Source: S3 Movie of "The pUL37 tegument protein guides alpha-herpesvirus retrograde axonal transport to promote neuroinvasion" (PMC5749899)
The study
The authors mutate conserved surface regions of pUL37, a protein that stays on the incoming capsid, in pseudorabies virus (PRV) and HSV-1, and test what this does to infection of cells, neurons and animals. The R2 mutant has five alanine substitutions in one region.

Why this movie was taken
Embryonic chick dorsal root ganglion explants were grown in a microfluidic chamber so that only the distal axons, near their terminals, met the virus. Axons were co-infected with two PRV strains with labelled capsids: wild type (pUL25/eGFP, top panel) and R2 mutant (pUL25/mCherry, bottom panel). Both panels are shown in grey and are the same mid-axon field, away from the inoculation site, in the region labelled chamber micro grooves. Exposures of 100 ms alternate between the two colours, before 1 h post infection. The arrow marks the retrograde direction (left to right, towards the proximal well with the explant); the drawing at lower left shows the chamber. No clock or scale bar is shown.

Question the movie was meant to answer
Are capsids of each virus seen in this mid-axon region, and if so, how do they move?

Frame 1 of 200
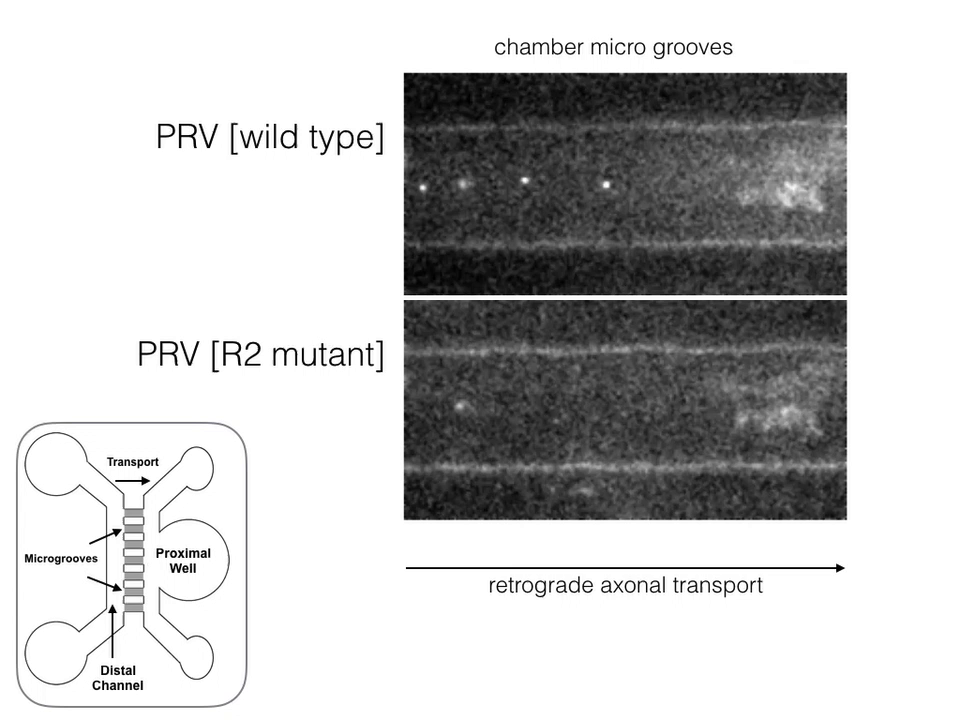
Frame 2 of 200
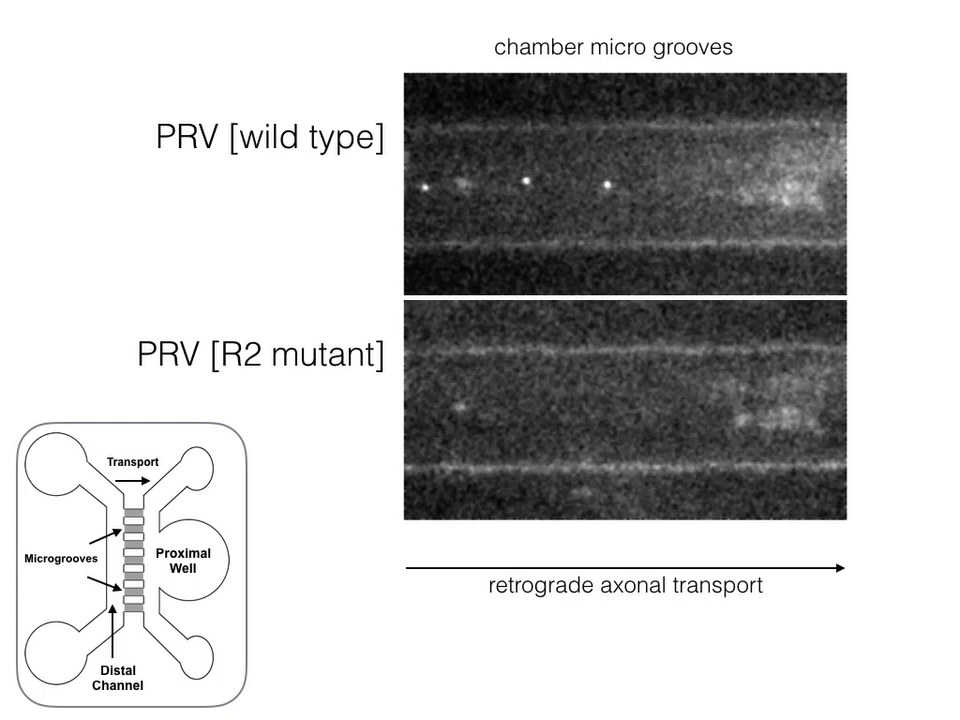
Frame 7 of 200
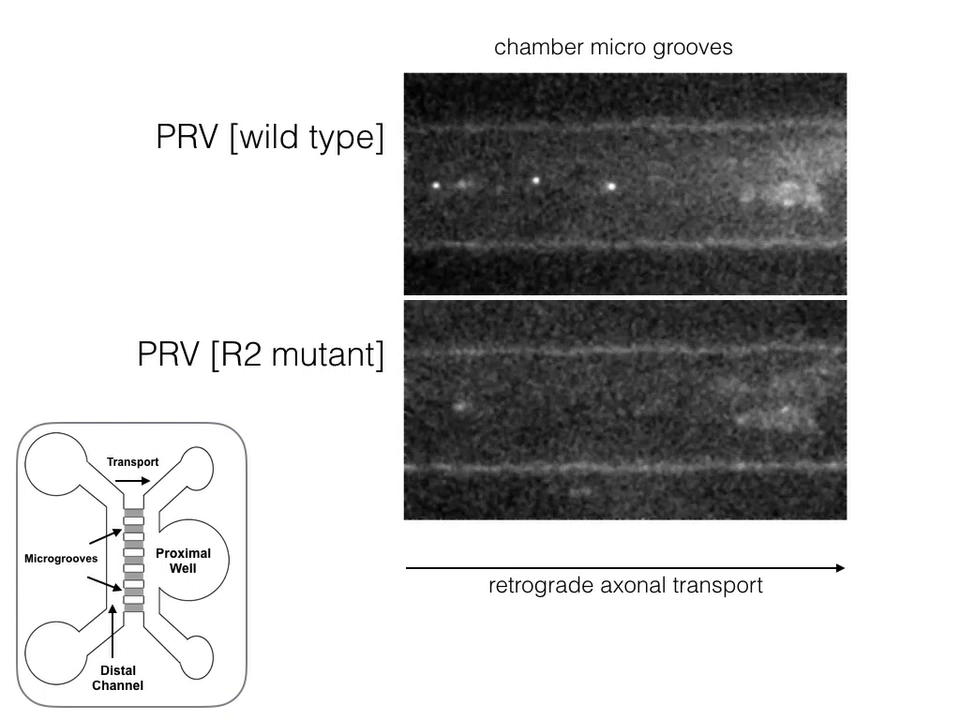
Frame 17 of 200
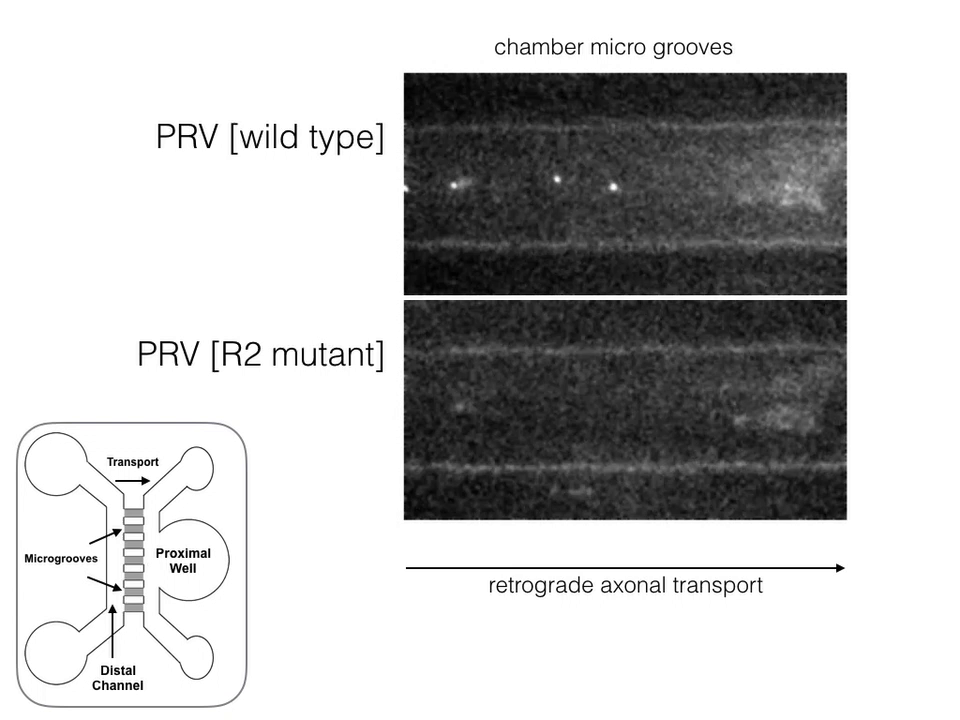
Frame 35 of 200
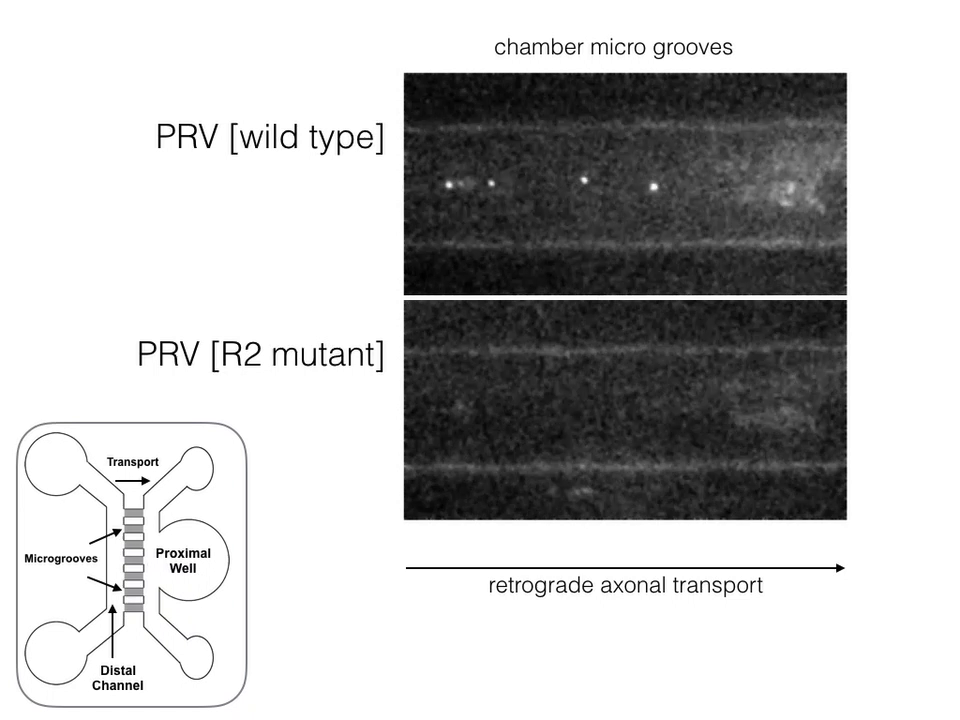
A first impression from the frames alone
Five wild-type capsids travel along a route where no moving R2 capsid is seen. Seen: five sharp wild-type puncta move retrogradely, while the R2 channel shows only fixed, blurred or fading signal. Both viruses met the same terminals, so unhealthy axons are an unlikely cause. Inference: the R2 surface of pUL37 is needed for early sustained retrograde delivery. The field alone cannot separate failed entry, capsids shuttling near the terminals, delayed arrival, unequal inocula or dimmer mCherry capsids. It is the answer the movie was made to give, so it is important but not unexpected.

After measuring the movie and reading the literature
Normal herpesvirus travels the axon; mutant not seen
When a normal and a mutant herpesvirus were offered together to the far ends of nerve fibres, five normal particles and no mutant particles were seen travelling towards the cell body in the one stretch filmed, which is what the authors report.

PRV entering a sensory nerve ending must have its capsid carried back along the axon to the nucleus. Here only distal axons met the virus, so a capsid mid-axon should have been carried there. Five wild-type capsids and no R2 capsids are seen moving, in one groove.

First, what is missing. There is no fluorophore swap, no wild-type mCherry in this chamber, no view of the distal channel, no later time, no second groove, and the inoculum split is not given in the Methods. Zero against five allows an R2 arrival rate up to 0.82 of wild type at one-sided 95 %. The movie alone therefore cannot show a complete block or its cause.

What is seen is solid. The five wild-type puncta move towards the proximal well with pauses and almost no reversal. The R2 panel has no moving track, retrograde or shuttling. That negative has a working control: spots added to the R2 panel are found at 25-30 % of wild-type display amplitude, whether they travel or shuttle. Wild-type signal does not leak into the R2 panel in general.

Some measurements cut the other way. About 5 of 15 fixed R2 peaks lack a clear wild-type counterpart, so a few stalled R2 particles are not excluded. A faint fixed R2 spot flickers near x 251, close to where a wild-type capsid pauses; its cause is unknown. In the sister movie with both viruses in mCherry, all 11 wild-type tracks are net retrograde, and 66 of 99 R2 tracks stay within 30 px, but 27 of 99 are net retrograde against 6 anterograde. R2 in that field is thus strongly impaired by median displacement, not strictly free of retrograde movement. These tracks are fragments and include fixed debris.

The mechanism is inference from elsewhere in the paper: near-zero net displacement and no delivery to nuclear rims with a two-colour control (Fig 4), normal axonal entry and disassembly (Fig 5), and no ganglion or brainstem infection in rats up to 144 h (Fig 8). With those, reduced early retrograde delivery is very likely.

None of it is new. Text and legend state this result from this movie. The nearest other paper opened finds reduced but residual retrograde transport for an HSV-1 strain 17+ R2 mutant, which tempers absolute wording for HSV-1 without contradicting this PRV field. Verdict: real and already reported; the inference is partly supported by the movie and otherwise rests on the paper's other data.

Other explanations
(1) mCherry capsids too dim in this chamber: no fluorophore swap, unknown gains. Against: single WT mCherry capsids in S1 have amplitude about 13.5 noise SD and R2 about 19, against a limit here of roughly 5 SD; a comparison across recordings, so inference. Fig 4D control. About 0.04. (2) Failed entry: against, Fig 5; Fig 2A in epithelial cells shows R2 internalization that overlaps WT but tends lower in several replicates. About 0.01-0.02. (3) Unequal inocula: chamber split not stated; explant co-infection used equal amounts with the same result. About 0.03. (4) Delayed instead of lost arrival: not separable in this movie; Fig 4D (3-4 hpi) and Fig 8C (to 144 h) argue against simple delay for PRV. A variant of the main reading. (5) Chance: with equal rates, 0 of 5 has p = 0.03 one-sided. (6) Unhealthy axons: unlikely, since WT moves in the same groove, though the same individual axon is not proven to have met R2.

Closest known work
PMC5749899 (source; opened): same movie, same conclusion. Nothing is left as new. PMC12772277 (opened in passages): the nearest other paper; HSV-1 strain 17+ with R2 mutation keeps reduced retrograde transport and establishes latency in mice, while noting that PRV and BoHV-1 R2 transport was suppressed; different virus and assay. PMC2426917 (abstract opening only): microfluidic chamber for PRV transport, no R2. PMC8906396 (abstract opening only): PRV US3 promotes retrograde transport. PMC9093089 (BoHV-1 R2): could not be opened, known only through its citation in a check.

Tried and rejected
Bleed-through: none in the stack. Dim or shuttling R2 movers: none found, with injected controls recovered. Static R2 signal all shared with WT: rejected as too broad, about 5 of 15 weak peaks are not clearly shared. Spot at x 251: not transport, cause open. Upper limit 0.6 on R2/WT: withdrawn, 0.82. Fixed-threshold spot counts in S1 WT: noise, discarded for noise-scaled tracks. One control script returned nothing and was rerun in two parts.

